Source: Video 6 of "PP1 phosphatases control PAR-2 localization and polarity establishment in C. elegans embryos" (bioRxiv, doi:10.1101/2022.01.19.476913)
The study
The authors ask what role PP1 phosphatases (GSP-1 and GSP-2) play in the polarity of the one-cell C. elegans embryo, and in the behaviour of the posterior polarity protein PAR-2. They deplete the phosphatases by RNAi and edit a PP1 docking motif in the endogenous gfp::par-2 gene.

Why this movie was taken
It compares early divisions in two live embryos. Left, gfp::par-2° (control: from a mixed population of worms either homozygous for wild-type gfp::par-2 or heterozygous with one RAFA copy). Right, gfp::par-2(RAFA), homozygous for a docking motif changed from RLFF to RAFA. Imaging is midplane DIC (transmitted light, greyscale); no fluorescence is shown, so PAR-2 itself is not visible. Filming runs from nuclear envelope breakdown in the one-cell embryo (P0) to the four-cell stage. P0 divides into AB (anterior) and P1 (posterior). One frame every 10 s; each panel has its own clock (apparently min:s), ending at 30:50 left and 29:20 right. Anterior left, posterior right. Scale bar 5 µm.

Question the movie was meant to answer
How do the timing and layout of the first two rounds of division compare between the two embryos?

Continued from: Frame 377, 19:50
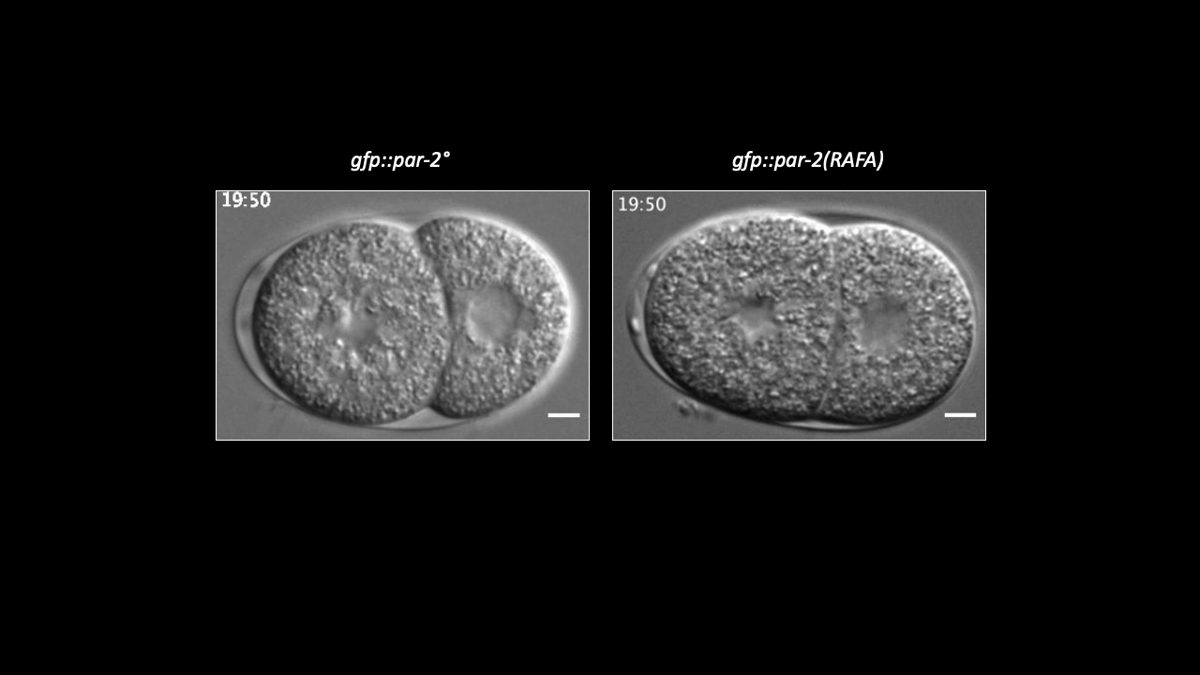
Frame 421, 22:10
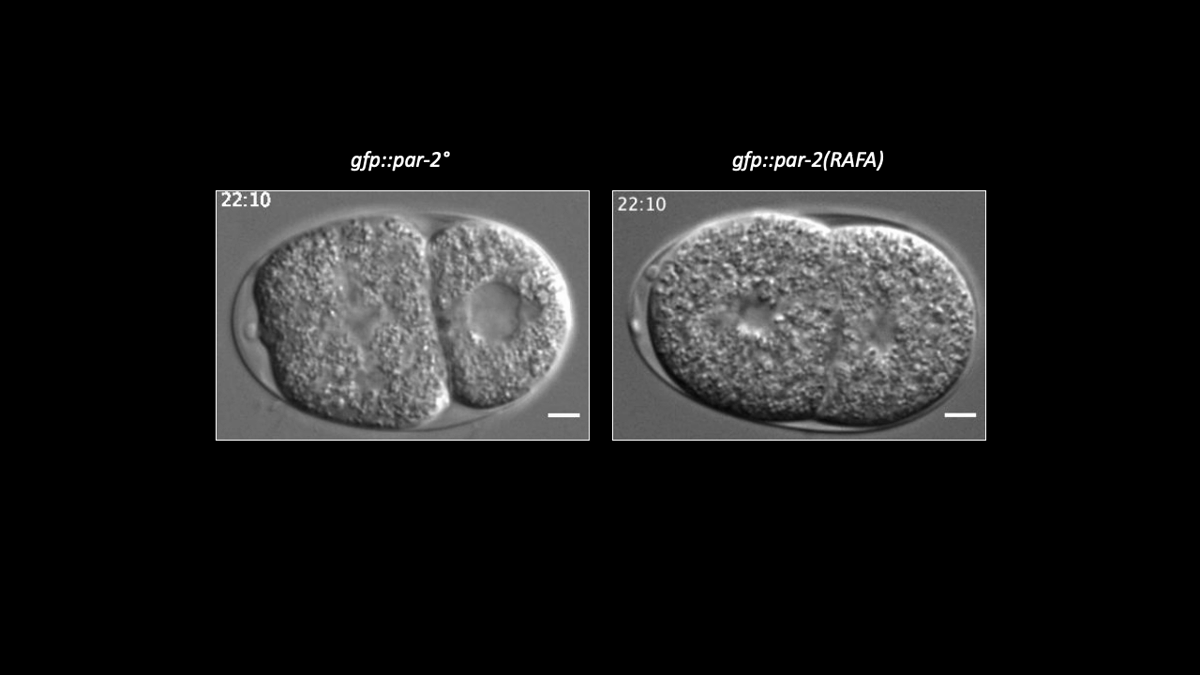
The control AB cell goes through anaphase while P1 has not yet entered mitosis. Its clear area, compact until about 21:00, spreads across the short axis, and by 22:10 separate clear zones lie toward both lateral sides with a narrower one between, probably spindle poles and midzone. From 21:20 AB widens transversely, flattening its once-bulging contact with P1, as expected if a transverse spindle elongates and pushes or pulls the cell outward. Its anterior margin is uneven by 22:10, perhaps an early furrow. P1's nucleus stays round and sharply bounded, with clear zones still on its long-axis sides.

In RAFA, P1's nucleus shrinks from about 20:10 and is a small, ragged clear patch by 21:00, probably after envelope breakdown, while AB still shows no elongation or furrow. The sisters are therefore in mitosis together, with a shorter AB lead than in the control. Weaker partitioning of mitotic regulators such as PLK-1, downstream of PAR polarity, could explain this. Neither RAFA spindle's axis is resolved.

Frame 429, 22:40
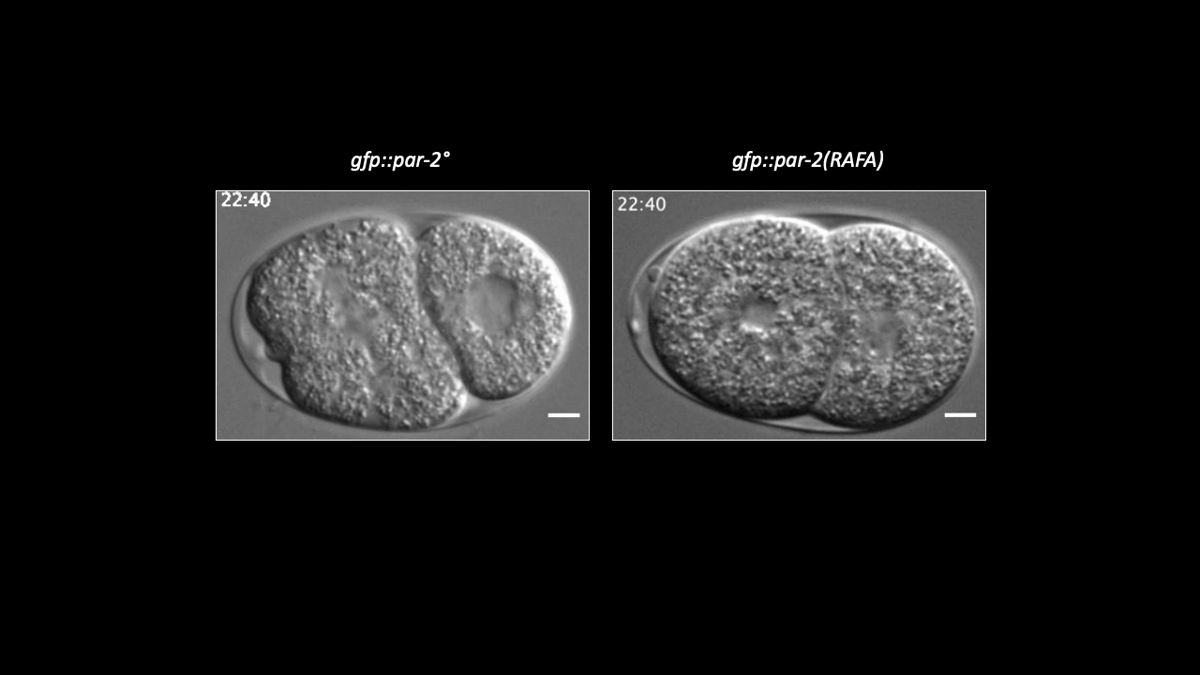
The control AB cell skews as it begins cleaving. Its chain of clear zones, probably spindle poles and midzone, tilts from transverse to oblique. One lateral half shifts anteriorly while the other slides posteriorly beside P1, swinging the AB–P1 contact oblique within about 30 s. In wild type, the elongating AB spindle skews this way within the confining eggshell, and the posterior-shifted daughter becomes ABp, marking dorsal; that fate is inferred here. The uneven anterior margin sharpens into a distinct notch, supporting the earlier furrow suggestion. Ingression is still one-sided, with no boundary across the cell. P1's nucleus stays large, but its edge is softer by 22:40, from either approaching envelope breakdown or a focus change.

In RAFA, AB keeps a compact clear area, and P1's ragged patch broadens slightly. Neither elongates clearly or furrows, so both are probably still before anaphase. RAFA P1 appears further into mitosis than control P1, although RAFA AB lags control AB, so a uniform delay cannot explain the compressed interval between sisters.

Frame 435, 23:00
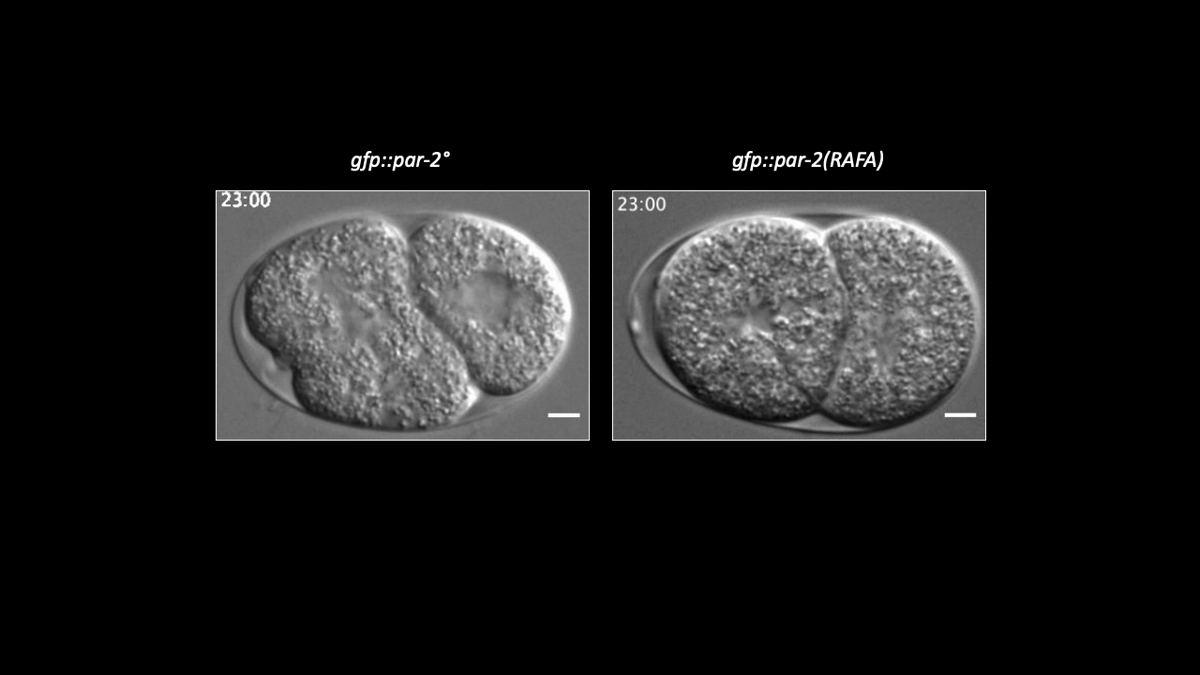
The control AB cell keeps skewing as its anaphase spindle turns further from transverse. Its posterior-shifted half slides farther along P1, and within 20 s their contact becomes more oblique and gently S-shaped. Spindle elongation inside a tight eggshell may drive this, and chiral counter-rotating actomyosin flows, known to accompany spindle skew in the AB lineage (PMC7394549), may contribute. The anterior notch persists without clear deepening, and no membrane crosses AB, so cytokinesis is still early. P1's nucleus remains a broad clear oval, but its rim loses definition and begins to blend with the clear zone facing AB. This continued softening makes approaching envelope breakdown more likely, though DIC cannot confirm it.

In RAFA, the AB cell rounds up. Over 22:40–23:00 its contact with P1 goes from nearly straight to bowed toward P1, and its front edge draws back from the anterior eggshell. Mitotic stiffening of AB's cortex could explain this, and a wild-type control from this study bows its contact in the same way just before AB anaphase. AB's compact clear area becomes small and star-like, and an oblique line crosses the nearby cytoplasm at 23:00, perhaps another level of the interface rather than a furrow. Neither sister clearly elongates, so anaphase order remains open.

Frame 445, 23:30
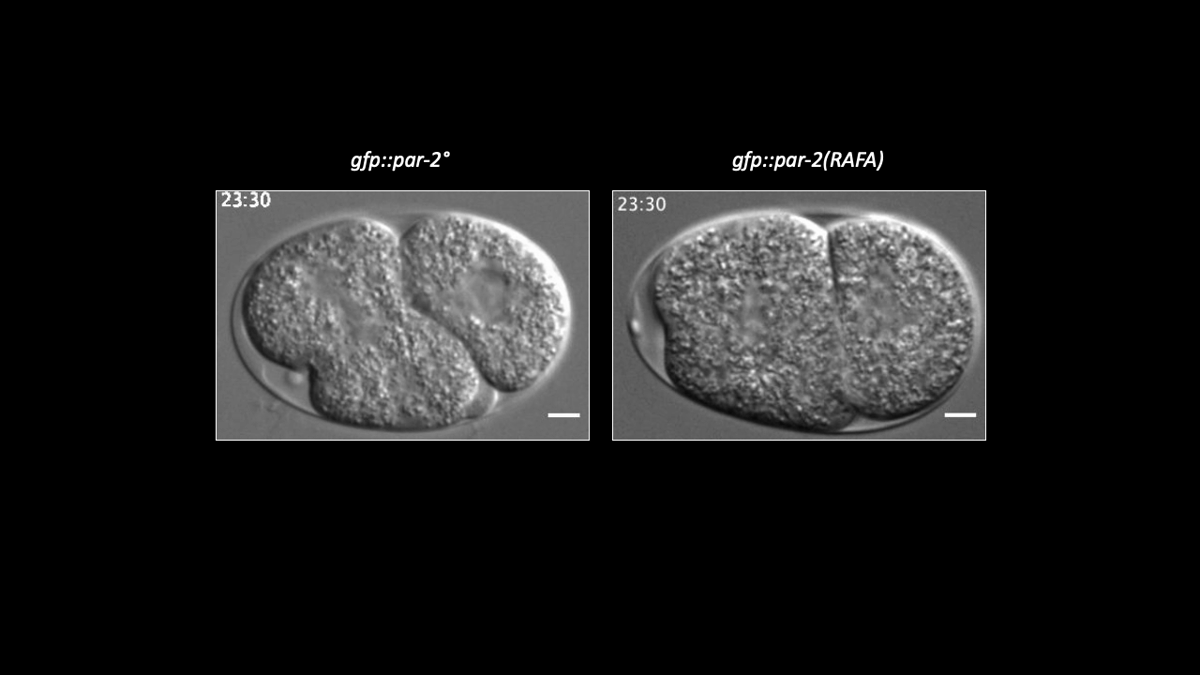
The RAFA AB cell now probably enters anaphase on a transverse spindle, about two minutes after control AB. The cell loses its rounded outline, widens transversely and flattens anteriorly, with a shallow indentation by 23:20–23:30, while its clear area lengthens across the short axis. Spindle elongation, through cortical pulling and midzone pushing, could drive this change, as in control AB. The bowed contact straightens by 23:20, but the gap in front of AB remains, so the brief rounding before anaphase was probably a real shape change. The oblique line is gone by 23:10 and was not a furrow. RAFA P1 has a diffuse clear patch but no clear elongation or furrow. AB therefore probably leads at anaphase too, although P1's spindle axis remains unresolved.

In the control, AB's anterior furrow deepens into a step, and its contact with P1 kinks opposite, probably marking the far side of the cleavage plane. The posterior-shifted half keeps sliding along P1, but no complete boundary crosses AB. P1's clear nuclear area looks smaller and less regular yet persists, so it probably remains near envelope breakdown.

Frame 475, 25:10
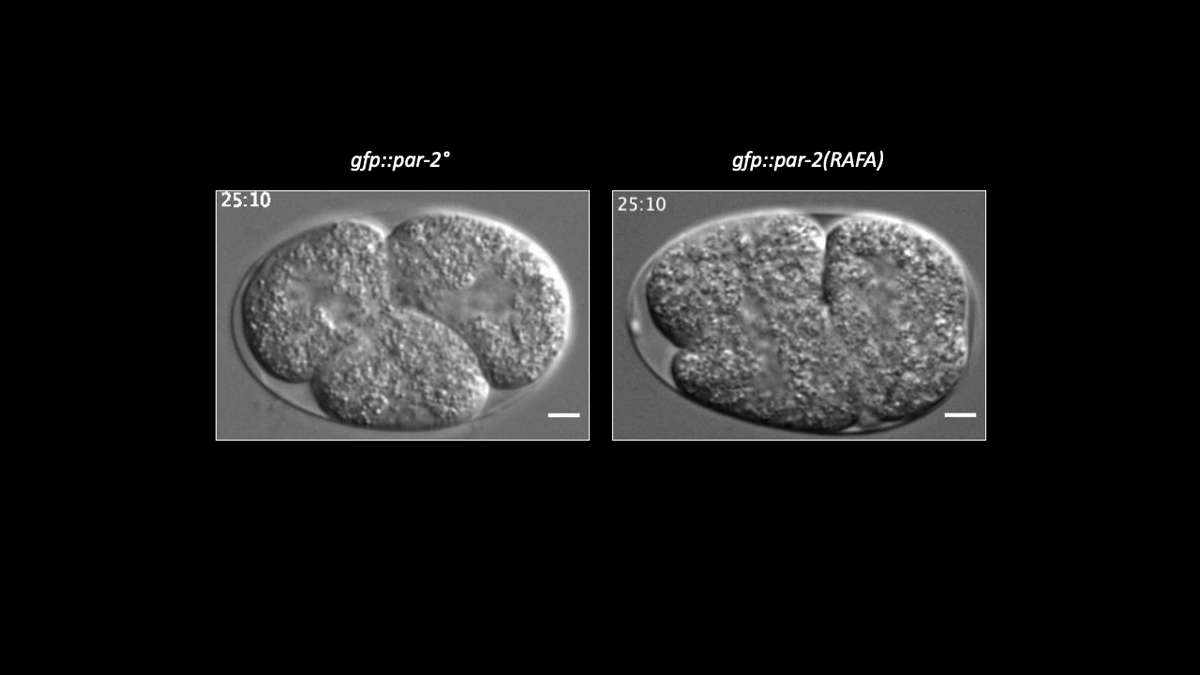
The control AB cell nears the end of cytokinesis as P1 probably enters mitosis. AB's anterior furrow cuts inward and ABp rounds up against P1, although a clear strip, probably spindle midzone, still links it to ABa and hides whether the ring has closed. P1's nuclear outline fades by about 24:20. By 24:40 a clear area about two and a half times longer than wide lies along the long axis, fitting envelope breakdown and spindle assembly on the axis set by the earlier asters. P1 has no furrow.

In RAFA, AB's shallow anterior dent becomes a deep cleft, confirming cleavage by a transverse spindle, but no boundary crosses the cell. RAFA P1's spindle also appears transverse: by 24:00–24:30 its clear zone is about twice as long across the embryo as along it, a right angle to the control's. This is the orientation expected if P1's centrosomes fail to rotate, as in embryos lacking PAR-2. Its posterior margin then flattens from about 24:40 and is slightly dented by 25:10, much as AB's anterior margin changed at anaphase onset, so P1 is probably starting to divide. Its sisters are then less than two minutes apart, whereas control P1, about three minutes behind AB, has yet to elongate clearly.

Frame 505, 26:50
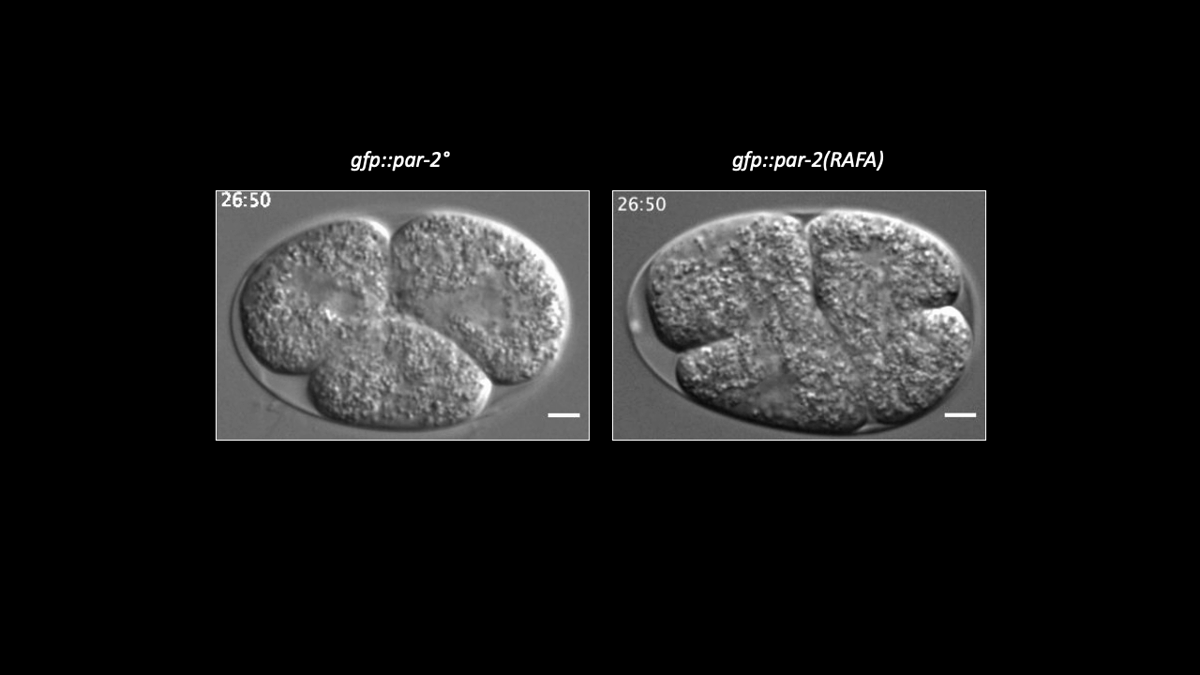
The RAFA P1 cell is now cleaving on a transverse spindle, like its sister. The posterior dent becomes a notch by 25:30 and a deep cleft along the embryo's long axis by 26:50, while AB's cleft cuts in from the opposite end. Neither has visibly crossed its cell. In par-2 mutants, PAR-3 spreads into P1 and blocks centrosome rotation; loss of PAR-2 function could similarly explain this plane, though PAR-3 is not visible here. P1 indents only about 1.7 minutes after AB, so division timing is also compressed. The AB–P1 contact turns more oblique, probably as both transverse spindles skew within the eggshell.

Control P1 keeps its clear, probably spindle, region aligned roughly with the long axis and has no furrow, over four minutes after AB's first anterior unevenness. ABa's clear area becomes a broader oval, perhaps a reforming nucleus, but closure between ABa and ABp remains unresolved.

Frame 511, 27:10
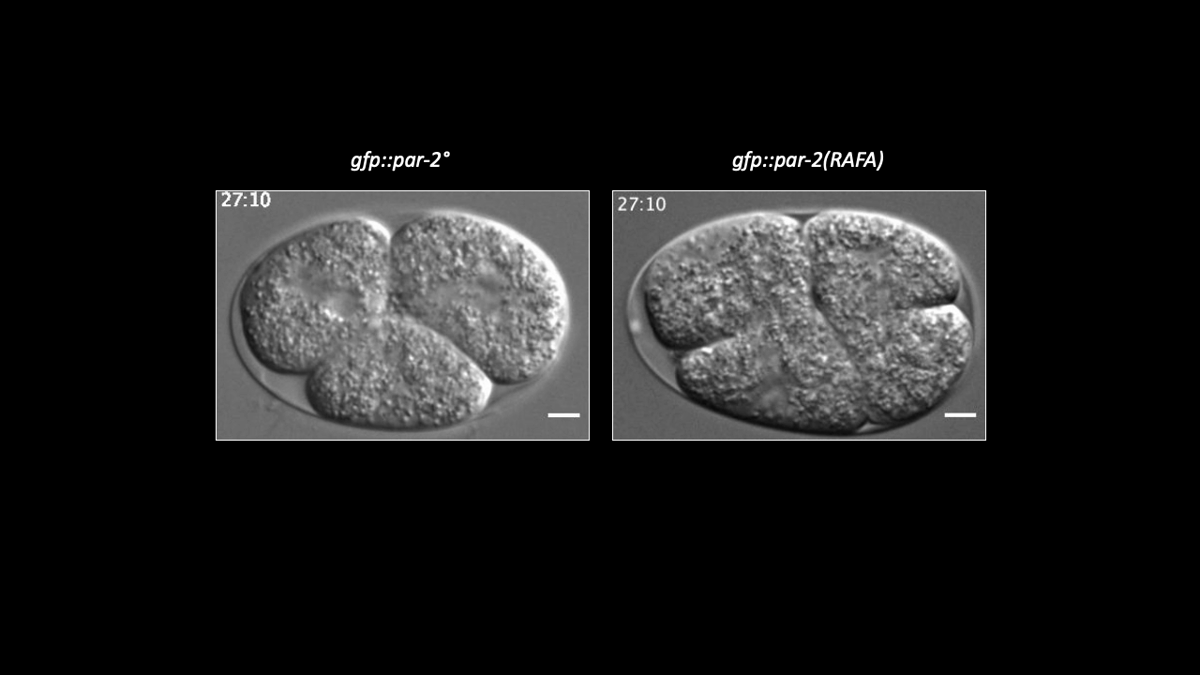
The control P1 cell is still in mitosis on a long-axis spindle, with no convincing sign of anaphase. Its granule-poor zone still runs from near ABa back toward the posterior. The zone's broad posterior end briefly shows a curved edge at 27:00, then becomes narrower and more irregular by 27:10, most simply because the pole moves through the focal plane, though cortical pulling on its aster could also reshape it. The zone does not lengthen, and P1's outline and its oblique contact with ABp barely move, so neither spindle elongation nor a furrow is evident.

In RAFA, both sisters remain in cytokinesis together. The AB and P1 clefts lengthen only slightly, and their flanks come closer together, as expected when new daughter membranes begin to adhere behind the ring. A smooth patch in one AB half becomes rounder, perhaps a spindle pole or reforming nucleus. Neither ring can be seen to have closed.

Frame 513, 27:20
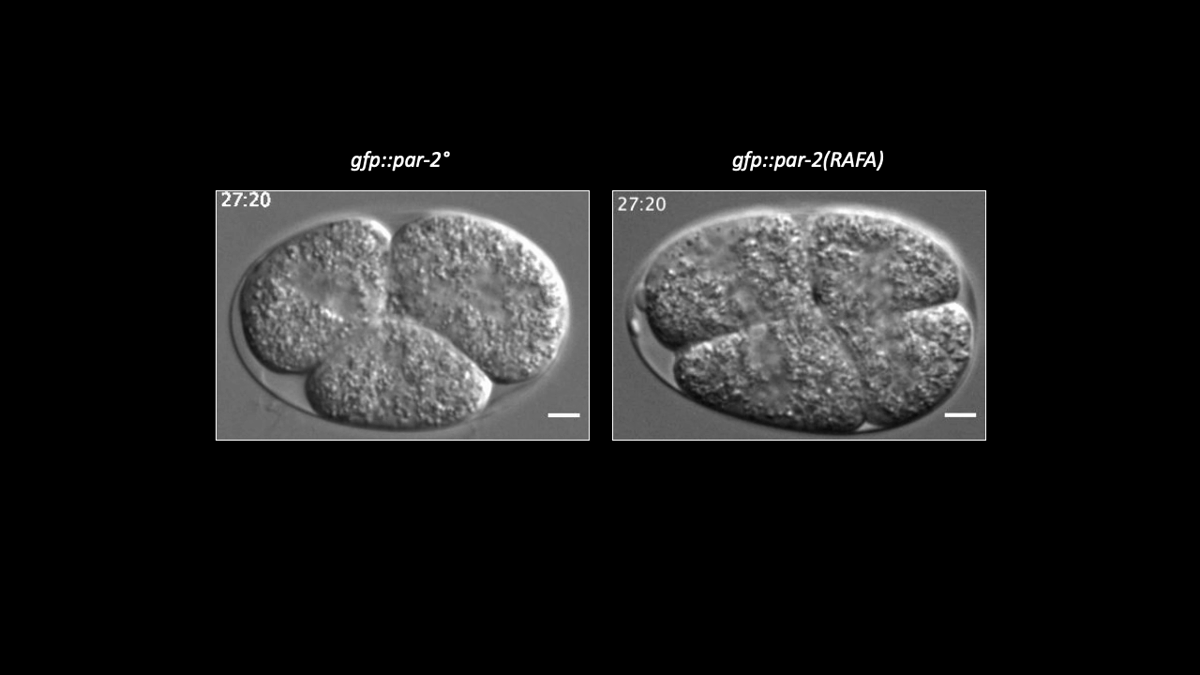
The RAFA embryo shows both sisters in late division on transverse spindles. P1's granule-poor zone now runs from one lateral half, past the tip of its posterior cleft, into the other. This probably marks the spindle midzone bridging two daughters that are still connected, and it agrees with the transverse clear zone P1 had before it furrowed. In AB, the cleft can be traced further toward P1, with a smooth patch on each side of the cleavage plane. These are probably daughter nuclei reforming, which suggests AB is slightly ahead of P1. Granule texture and cell edges change throughout this embryo within 10 s, so a focal shift probably exposed these features and the clefts may not have advanced. Closure of either ring remains unproven.

Control P1 scarcely changes. Its granule-poor zone still extends posteriorly from the ABa contact without lengthening or a furrow, so it is probably still before anaphase, while RAFA P1 is well into cytokinesis.

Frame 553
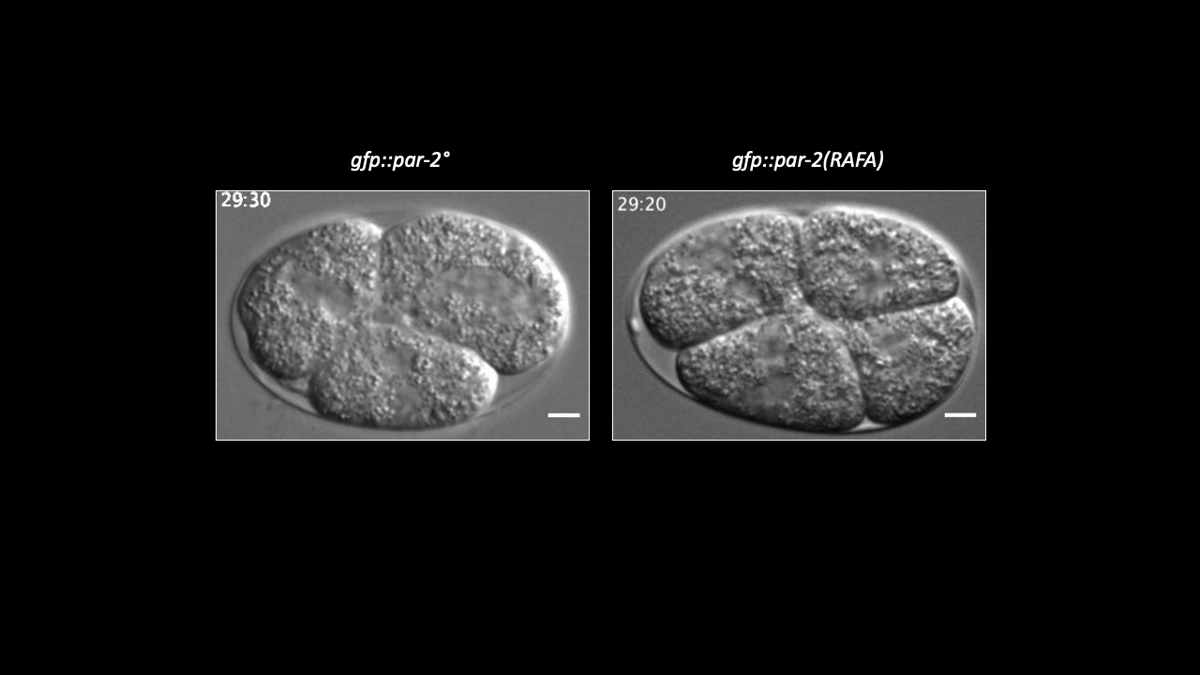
The RAFA embryo has essentially reached four cells, while control P1 remains uncleaved. In RAFA, AB's cleft reaches the AB–P1 contact, and P1's cleft closes inward to meet it by about 28:40. By 29:20 continuous boundaries outline two anterior and two posterior cells around a central junction. Both sisters have therefore cleaved along the long axis, at nearly the same time, giving P1 daughters of broadly similar size. That layout confirms the transverse P1 axis and fits reduced PAR-2 function, though abscission cannot be seen.

Control P1's clear zone is sharply outlined again by 28:00, partly because focus improves, and is now about three times longer than wide, keeping its long-axis alignment and widening posteriorly. P1 also pushes slightly toward ABa. This is probably anaphase spindle elongation with posterior aster expansion. No furrow is visible at 29:30, about seven minutes after AB's, well beyond the roughly two minutes usual for wild type (PMC7859328). ABa's clear area becomes a distinct oval, and pale patches appear in ABp, probably reforming nuclei.

